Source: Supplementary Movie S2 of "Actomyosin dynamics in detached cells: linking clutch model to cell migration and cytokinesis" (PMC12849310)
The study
The authors detach Dictyostelium discoideum cells from the substratum, or use cells that cannot adhere, and image actin, myosin II and the cell surface to study how the cell cortex behaves without adhesion.

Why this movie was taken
It is part of the basic description of myosin II in detached cells. One polarized cell expresses GFP-myosin II (white; brighter means more myosin II near the coverslip). It is most likely a talin A/B double-knockout cell, as in the matching figure, but the caption does not give the genotype. The cell is gently pressed under an agarose block so that its ventral cortex can be filmed by TIRF microscopy; small bright marks are individual myosin II filaments. The paper calls the pseudopod side anterior and says myosin II is mainly posterior, so the bright left end is probably posterior; the frames carry no labels. Single panel, 28 frames; frame interval and scale not given.

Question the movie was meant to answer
How do myosin II filaments in the cortex behave over time in a detached cell, and does this differ along the cell?

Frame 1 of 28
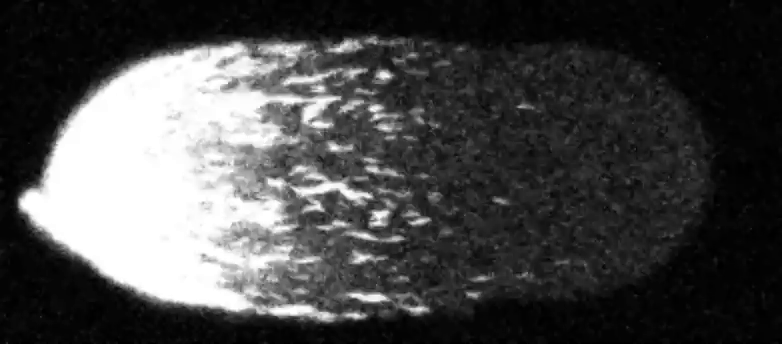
This cell's cortex is a thin actin network under the membrane, made contractile by myosin II. In Dictyostelium, myosin II hexamers assemble into short bipolar filaments that bind actin, pull on it and generate tension; heavy-chain phosphorylation drives their disassembly and return to a soluble pool. Crawling cells normally concentrate these filaments at the rear, where contraction retracts the tail and squeezes cytoplasm forward. Talin links cortical actin to adhesion sites, so in this cell, probably a talin A/B null, the cortex should contract with little anchorage to the substratum. The movie asks how filaments then appear, move and disappear along the cell.

The cell is already strongly polarized. GFP-myosin II packs the presumed posterior so densely that the signal saturates and filaments cannot be separated there, extending into a small knob at the tip, perhaps a retracting tail remnant. Toward mid-cell the sheet breaks into discrete filaments and longer, sometimes branched clusters, mostly lying along the cell's long axis, which suggests an aligned actin network or axial tension. The presumed anterior holds only a few isolated filaments over a dim haze, probably unassembled myosin. One frame cannot tell whether local assembly, rearward transport or slower posterior disassembly maintains this gradient.

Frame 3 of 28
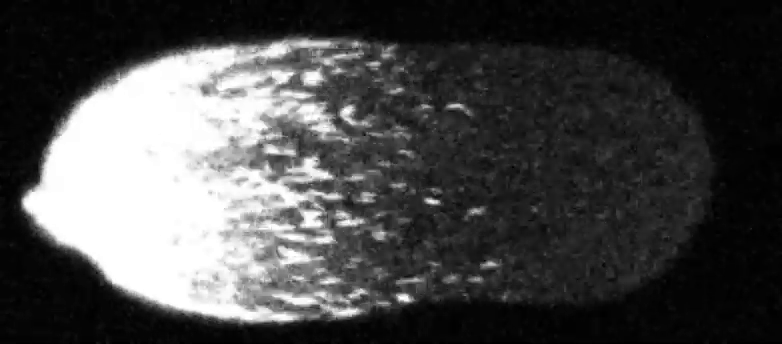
The cell's ventral cortex is flowing toward the presumed posterior, carrying myosin II with it. The branched cluster, the compact cluster below it and the long curved filament beside them all shift rearward together, largely keeping their arrangement, and the branched one reaches the dense posterior sheet. Isolated filaments farther forward move the same way at a similar pace, while both cell ends stay almost in place. A shallow notch in one flank, just ahead of mid-cell, also travels rearward by about a tenth of the cell length, in step with the filaments, so the cell surface is probably deformed together with the cortex beneath it. The cortex therefore moves relative to the cell ends, as expected if contraction at the myosin-rich end pulls on an actin network poorly anchored to the substratum.

New filaments also become visible anterior to mid-cell and join the flow, and the forward isolated one becomes brighter and arc-shaped, probably by adding myosin. Local assembly plus rearward transport thus helps build the gradient. The sheet's front edge barely advances despite this supply, so filaments probably pack together or disassemble posteriorly, where saturation hides their fate.

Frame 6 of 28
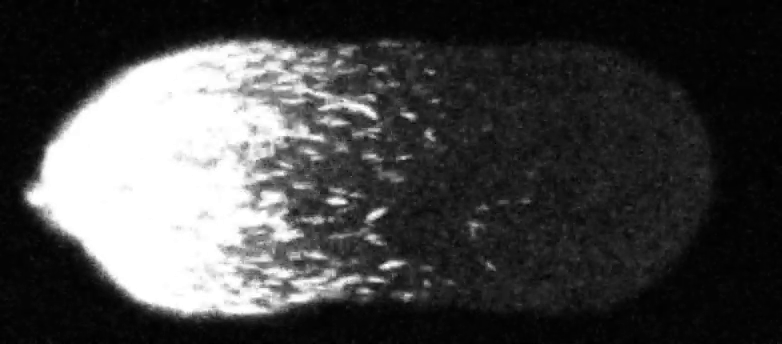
The cortex keeps flowing rearward at a steady pace, and its myosin filaments grow as they ride. The forward arc moves back about a seventh of the cell length while becoming a long, bright, curved structure. Several isolated filaments below it travel nearly as far and also stand out more strongly, including one that now lies obliquely. They probably recruit soluble myosin II or merge with neighbouring filaments, so the gradient may reflect growth during transport as well as delivery.

The middle cortex moves as a sheet with little compression, and the flank notch rides back past mid-cell with it. Filaments in the crowded zone at the front of the saturated sheet move about an eighth slower, and those at its rear slower still, so the cortex already converges there and packs its myosin. The sheet's front edge holds or creeps forward against the flow, consistent with continuing assembly and accumulation.

Well ahead of the others, a small, irregular group of filaments appears, first faintly, then more distinctly. It lies where no filaments were resolved nearby, so local assembly is likely, though descent into the TIRF field could look similar.

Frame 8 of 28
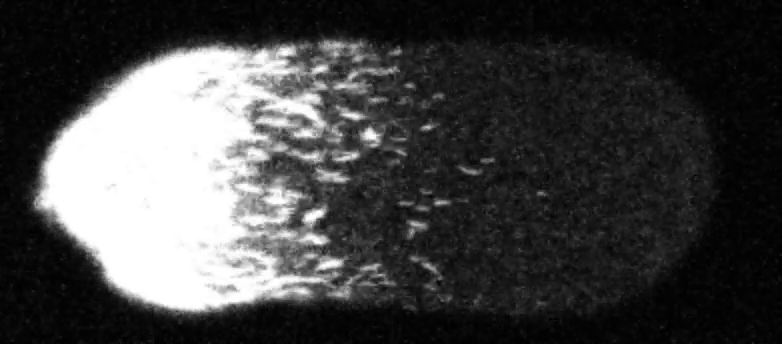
The rearward flow continues at about the same pace, a little under a tenth of the cell length over this interval, and now sweeps the small forward filament group into mid-cell. Its members brighten as they travel, and a compact cluster on the other side of the cell becomes a bright knot of filaments pointing in several directions, probably by recruiting myosin or gathering neighbours. Their origin ahead of the existing filaments and subsequent transport favour assembly on a moving actin cortex.

New filaments appear still farther forward, first as faint specks and then as a short curved filament already moving rearward. One speck behaves differently: within the anterior third it holds its place while its neighbours move back by a twentieth of the cell length in a step. It may not yet be coupled to the flowing actin, or may be held from outside the cortex. Assembly is patchy, and the filament-poor gap behind the forward group travels with the flow without filling in.

The saturated sheet's front edge recedes slightly at mid-width, more slowly than the filaments, so its boundary depends on uneven supply. The posterior knob becomes blunter, suggesting slight tail retraction, while the anterior margin barely moves.

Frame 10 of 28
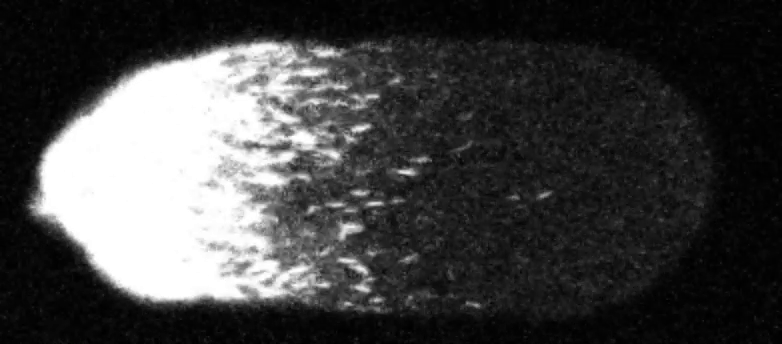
The cortex keeps flowing rearward at about a tenth of the cell length over this interval, carrying its myosin filaments as a coherent sheet. The V-shaped cluster and the short row above it keep their shape and spacing, while the multi-directional knot rides into the crowded zone and becomes hard to separate from its neighbours. Below it, the band of discrete filaments ahead of the saturated sheet narrows as they join it. The sheet's front edge stays uneven, with little net advance, so posterior packing or disassembly probably still offsets delivery.

In the anterior third, the speck that was already standing still keeps its place throughout and more than doubles in brightness, while the cortex around it moves on. It is probably a filament assembly held there or not yet caught by the flowing actin; repeated assembly at one site could look the same. A second short filament then lies one flow step behind it, as if shed from it. A faint curved filament also appears in mid-cell, and a small one just behind the row, so the gap is starting to fill.

The posterior knob is pointed again, which weakens my earlier reading of tail retraction.

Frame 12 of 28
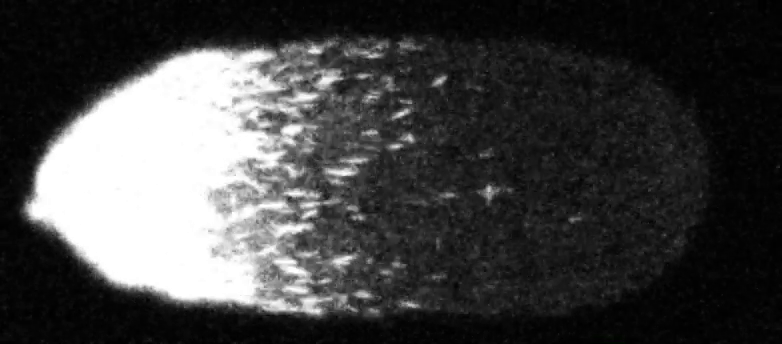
The cortex keeps flowing rearward at the same pace, a little under a tenth of the cell length, while myosin II assembles on it in transit. The speck that had stood still in the anterior third is now captured: it moves back more slowly than its companion in the first step, then at full speed. As it joins the flow it roughly triples in signal and becomes a bright cross with arms pointing in several directions. Recruitment of new filaments onto an existing one would explain this better than simple growth, although chance overlap is possible. The two faint filaments seen earlier near mid-cell also brighten as they ride back, and another joins them from a spot where none was resolved before.

The V-shaped cluster flattens along the cell axis as it enters the crowded zone, perhaps because its filaments realign with the neighbouring actin.

A faint filament now appears still farther forward and off the pair's track, so the cell nucleates filaments at scattered places and not only where the speck stood. The saturated sheet reaches farther forward along one flank, where accumulation may briefly outpace removal.

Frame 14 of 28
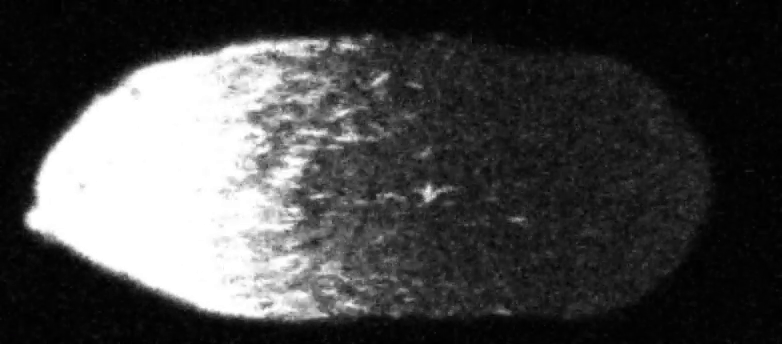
The cortex keeps carrying myosin II filaments rearward at nearly unchanged speed, a little under a tenth of the cell length. The cross-shaped cluster stays bright and keeps several arms throughout, making chance overlap less likely and supporting physically linked filaments. The faint filament ahead of it also brightens and lengthens as it rides, so it is probably still recruiting myosin.

Delivery is now building up the sheet's middle: the paired mid-cell filaments merge into a bright clump as they reach it, and its dim central notch largely fills. The flank where I noted accumulation also stays advanced, although the haze thickens too, so part of this build-up could be optical. Two tiny dim gaps within the saturated sheet drift rearward over the last step, one at about half the speed of the forward filaments and the other, nearer the tail, at about a seventh. If they mark cortex, flow falls away steeply toward the tail, which would compress the network and pack its myosin.

One posterior flank draws inward while the tail tip stays in place. The inward dip reaches it from farther forward along the same flank, so it is probably a cortical deformation carried rearward rather than a contraction begun there.

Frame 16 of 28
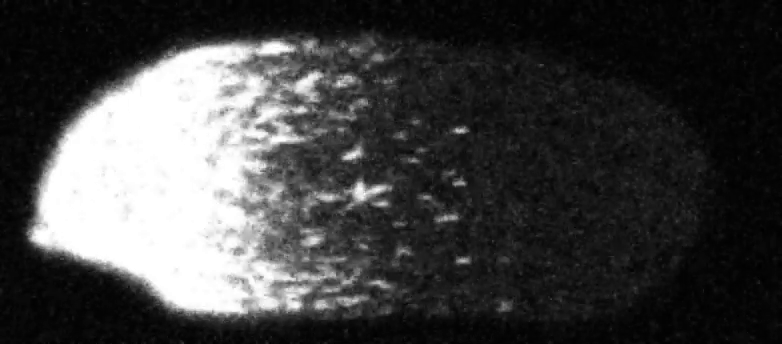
The cell adds myosin II filaments across much of its width ahead of the cross while the cortex keeps flowing rearward at about a tenth of the cell length over this interval. A speck or two shows there at first, then a loose band of short filaments stands out. It looks like a burst, but the haze thins and the filaments sharpen in the same step, and most members of the band already have a faint counterpart one step upstream. Only a few brighten too much for the sharper view to explain, so assembly was probably spread over several steps, with altered focus or illumination revealing it suddenly. The band stops rather sharply, leaving the anterior third nearly empty; assembly is probably infrequent there.

The cross gains longer arms and the small filament beside it thickens, so growth in transit continues. The clump in the sheet's middle is carried rearward and the notch reopens, so that build-up was temporary or partly optical. The inward bend of one posterior flank deepens to a concavity beside the stationary tail tip, as the dip carried along that flank piles up where the cortex slows; local contraction there may add to it.

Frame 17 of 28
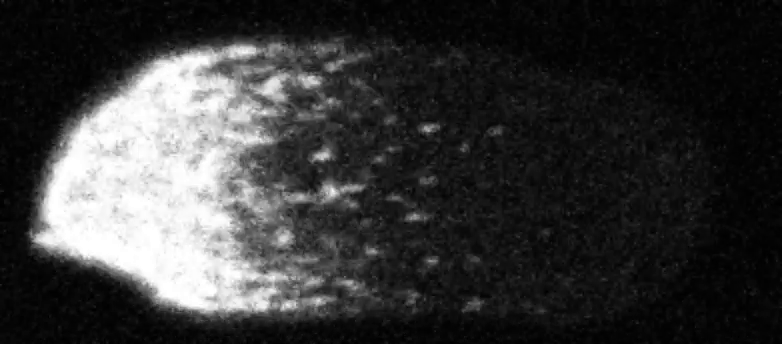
The cortex keeps flowing rearward, carrying myosin II filaments about a twentieth of the cell length in this single step, the same pace as before. The forward filaments and the cross move equal distances, but clusters at the ragged front of the dense sheet move about an eighth less, and those within its edge about a quarter less. The cortex therefore starts to slow and compress where the sheet begins, which packs arriving filaments together.

The recent band travels as a unit, and a few faint filaments appear ahead of it, where none was resolved upstream. Assembly thus continues behind the anterior third. The cross now lies flatter along the cell axis, its steep arm less distinct, perhaps because filaments are aligning with actin.

The dense sheet, the haze and even the anterior outline dim together, which points to altered TIRF illumination or focus. Changes in the haze therefore cannot show whether assembly is depleting soluble myosin; the sheet's apparent thinning likewise need not mean disassembly.

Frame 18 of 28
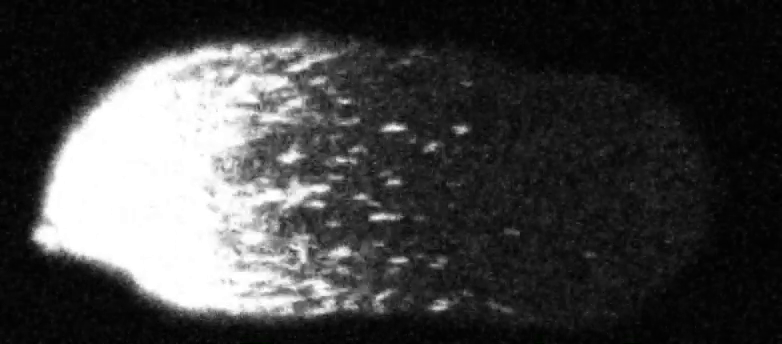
The cortex keeps its rearward pace, about a twentieth of the cell length in this step. Filaments from the forward row back to mid-cell move almost equally, while those at the ragged edge of the dense sheet lag by about a sixth, so the cortex keeps compressing as it enters the sheet. On one flank, the outline steps inward at a notch ahead of mid-cell that also rides rearward, so the surface deforms with the moving cortex. The sheet, the haze and the anterior outline all brighten together, so the previous dimming was mostly optical, and much of the filaments' apparent gain here need not be new myosin.

The cross regains its steep arms, which corrects my reading that it had flattened along the actin. Beside it, a faint streak rides back and now resolves as a short cluster lying across the cell axis, so local actin geometry probably allows some filaments to sit off-axis.

A filament that was a faint speck well ahead of the band moves back with the flow, and another speck appears deeper in the anterior third, with no resolved predecessor. Assembly there is therefore probably sparse rather than suppressed, though improved optics may have revealed the second one.

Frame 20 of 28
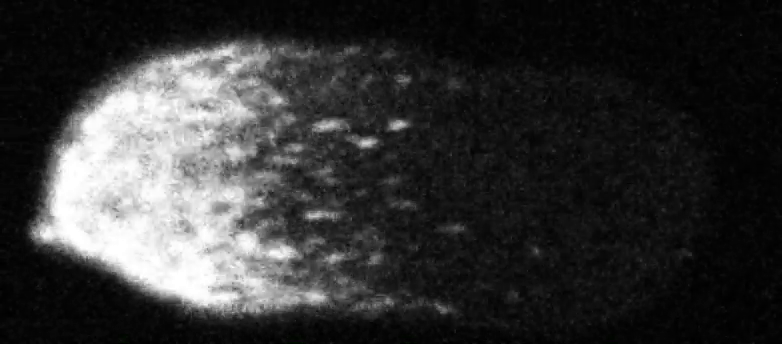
The cortex still carries myosin II filaments rearward at its usual pace, just under a tenth of the cell length over this interval. The three forward filaments on one side keep their spacing. The middle one of the trio brightens although the sheet and haze dim, so it probably gains myosin in transit. Few filaments appear behind them as the recent band moves back, and the poorly populated anterior region expands. Assembly therefore looks episodic, though very faint new filaments could be missed. The deepest anterior speck also moves rearward, more slowly in its first step than in its second, as if it were being caught by the flow. The notch in the flank ahead of mid-cell rides back by about a tenth of the cell length, matching the filaments.

The cross blends into the dense sheet and can no longer be followed with confidence. The final view is softer and dimmer, probably from TIRF focus or illumination, so the sheet's loss of signal need not mean disassembly. Reduced saturation does reveal uneven myosin inside it, with dim gaps and a bright posterior rim.

The flank concavity beside the tail becomes about two-fifths shallower but does not vanish.

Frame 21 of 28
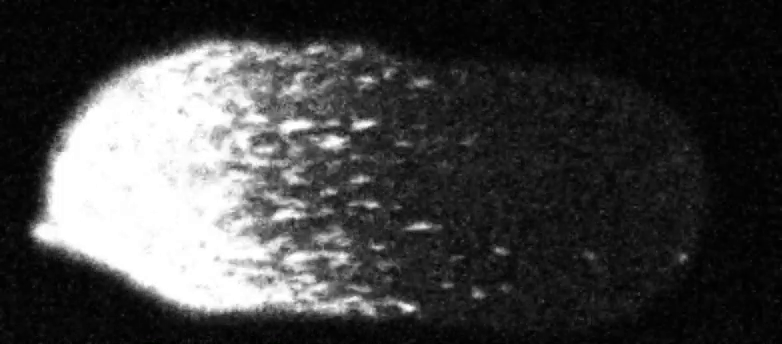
The cortex still sweeps myosin II filaments rearward by about a twentieth of the cell length in this step. The forward trio keeps its spacing, and filaments on both flanks and the deep anterior speck move almost equally, so the flow remains uniform across the cell's width.

The sheet saturates again and many fine filaments sharpen together just ahead of it, so the earlier dimming was mainly optical; this sudden gain need not be new assembly. Several faint filaments also show in the sparsely populated region ahead, with no resolved predecessor upstream. Some have probably just assembled, but others may have been hidden by the softer view, which weakens my suggestion that assembly is episodic.

A speck at the anterior margin is brighter but barely moves while the other filaments travel much farther. If it is a filament, the flow may begin just behind that margin, or the speck may not yet be coupled to moving actin; one step cannot decide.

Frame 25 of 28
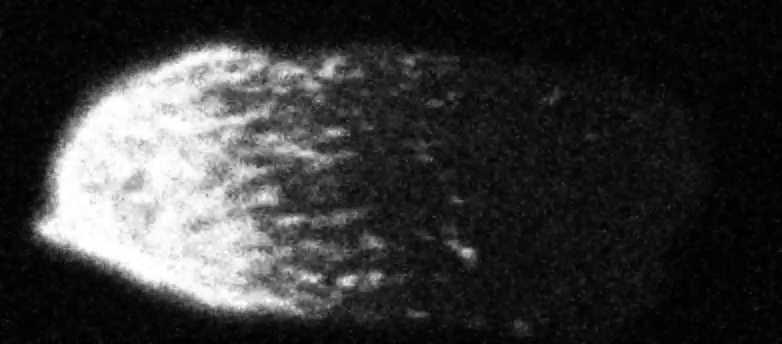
The cortex keeps carrying myosin II filaments rearward at an even pace, about a fifth of the cell length over this longer interval. The deep anterior speck rides as fast as the mid-cell trio, so flow is already at full speed at the rear of the anterior third. On the way it grows into a bright, oblique cluster, again suggesting recruitment of soluble myosin onto a filament in transit.

Few other filaments first appear ahead of mid-cell, then a loose row of faint ones forms across the cell width, near that cluster, and moves back with the flow; later specks show farther forward. The row first stands out in a slightly sharper view, so optics reveal part of it, but a few members brighten too much for that, and the later specks emerge as the sheet dims. Together they give modest support for episodic assembly.

The stationary speck at the anterior margin vanishes rather than joining the flow, so it gives no evidence for where flow begins. The sheet's reduced saturation and receding edge come with a softer, dimmer view, so they do not establish disassembly.

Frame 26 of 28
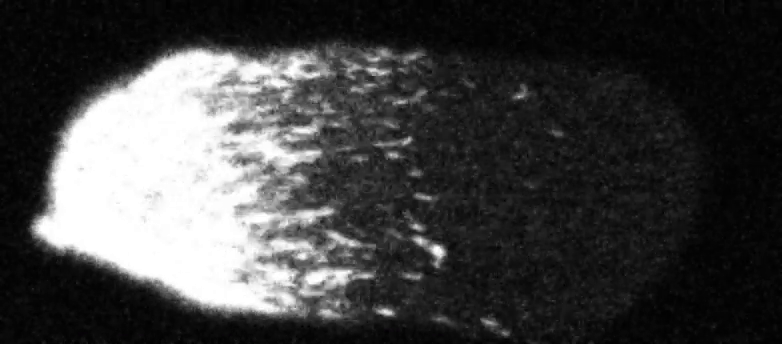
The cortex moves myosin II filaments rearward by another twentieth of the cell length in this step, and the flow now proves to be at full speed very far forward. The two late specks on one side, the front one within about the anterior fifth, travel as far as the oblique cluster and the mid-cell filaments. The cortex between them is therefore barely stretching, so new cortical actin is probably supplied close to the anterior margin, though actin is not imaged here.

The row near the oblique cluster moves back as a group. A speck on the opposite flank now resolves as a streak along the cell edge, and one very faint speck appears deep in the anterior with no resolved predecessor, so sparse assembly probably continues there.

The sheet saturates, the haze lifts and filaments sharpen together, so much of the apparent gain is optical. The sharper view shows many mid-cell filaments lying along the cell axis, supporting an aligned actin network or axial tension.

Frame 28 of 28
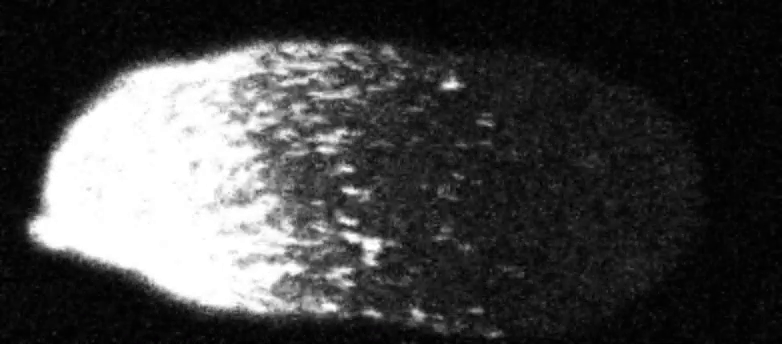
The cortex keeps carrying myosin II filaments rearward at the same pace, about a tenth of the cell length over this interval, while another loose row assembles ahead of mid-cell. The very faint anterior speck rides back at full speed and brightens, so it was a real filament. Several neighbours appear around it with no resolved predecessor, while filaments farther back keep nearly the same contrast, so a sharper view cannot explain them. A sparse gap separates this row from the one before, further supporting episodic assembly.

The oblique cluster's crosswise arm becomes more prominent, probably through recruitment or realignment. Farther back, the band of discrete filaments narrows as long ones blend into the sheet, whose edge advances little although its signal ends slightly stronger.

Over the whole movie, filaments mostly appear anteriorly to mid-cell, grow in transit and accumulate posteriorly, where the cortex slows and compresses. A steady gradient would still require posterior disassembly or removal from the ventral cortex, but saturation hides that step. Notches in the flanks travel with the cortex, so the flow also shapes the cell surface. Contraction probably helps drive the flow, though these frames do not test it.

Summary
The cell keeps its myosin II polarized on a cortex that moves continuously. The frame interval is unknown, so frame numbers serve as times. Throughout the movie, the ventral cortex ahead of the dense sheet carries GFP-myosin II filaments toward the presumed posterior at about a twentieth of the cell length per frame, while the cell ends barely move. Over the movie that amounts to more than one cell length of flow.

Filaments mostly appear between the anterior third and mid-cell, sometimes in loose rows (clearest in frames 27-28). They brighten and lengthen in transit, and some become multi-armed clusters such as the cross in frames 12-18. The flow then slows as it enters the dense posterior sheet, so the cortex compresses there and packs the filaments together. The sheet's front edge fluctuates without sustained advance, so posterior disassembly or removal from the ventral cortex probably balances delivery. Notches in the flanks ride rearward at the filaments' speed (frames 1-10 on one side, about 16-26 on the other). The concavity beside the tail, deepest near frame 16, forms as one such dip arrives; it becomes shallower but persists. Contraction of a poorly anchored actin network is a plausible driver, but this movie does not test it.

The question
The movie answers this largely. Myosin II filaments are dynamic, and their behaviour differs along the cell in number, growth and speed. The most anterior cortex holds few filaments; new ones arise mainly behind it, move rearward and grow (frames 3-6, 8-12 and 24-28), then accumulate in the posterior. Speed is uniform from about the anterior fifth to two-fifths of the cell length from the tail. It falls to about 85% at the front of the dense sheet and 70% within its edge; dim gaps deeper in the sheet move at about half speed, and one near the tail at about a seventh (frames 13-15). Where the flow first slows, myosin signal rises about 2.5-fold while speed falls only by about a quarter (frames 17, 20 and 25), so compression alone is too weak and local recruitment probably adds most of the myosin there.

Filament fate in the posterior remains unresolved because the signal usually saturates. Shared brightness changes (frames 15-18, 20-21 and 25-26) limit measurements of assembly; the sudden band in frame 16 is partly an effect of a clearer view. In the study's companion actin movie, cortical actin also flows rearward and slows toward the posterior, as expected if myosin II rides the actin network. With one cell and no adherent control, the role of detachment is untested.

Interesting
First, flow is uniform far forward, with little stretching between filaments (frames 17 and 26), and slows only posteriorly. New cortical actin may therefore be supplied near the anterior margin and the network taken apart in the rear. I am confident of the motion relative to the cell, less of the source and sink. If the view was re-centred on a crawling cell, the forward cortex could instead be stationary on the glass. Actin co-imaging, photobleached marks and fixed beads would test these ideas.

Second, surface notches travel with the myosin-bearing cortex. The companion bright-field movie shows the same outline frame by frame, evidently the same cell, with the same waves. Probably the membrane is tightly tied to the flowing cortex. In Drosophila fat body cells, actomyosin waves travelling to the rear deform the cell and power swimming (PMC12148041); whether these notches push on the surroundings here is unknown. Confidence in the shared motion is high. Imaging a membrane marker beside myosin, with and without myosin II, would test what forms the notches.

Third, a few specks do not follow the flow. One in the anterior third stood still and brightened over frames 7-10, then was captured and became the cross; another at the anterior margin stayed put and vanished (frames 20-22). Filaments may first assemble uncoupled from, or held against, the moving actin and only then engage it. Confidence is moderate for the pause and low for the cause, with so few cases. Single-molecule tracking in unsaturated movies, with an actin marker and non-phosphorylatable (3xAla) myosin, could test this and whether assembly comes in pulses.

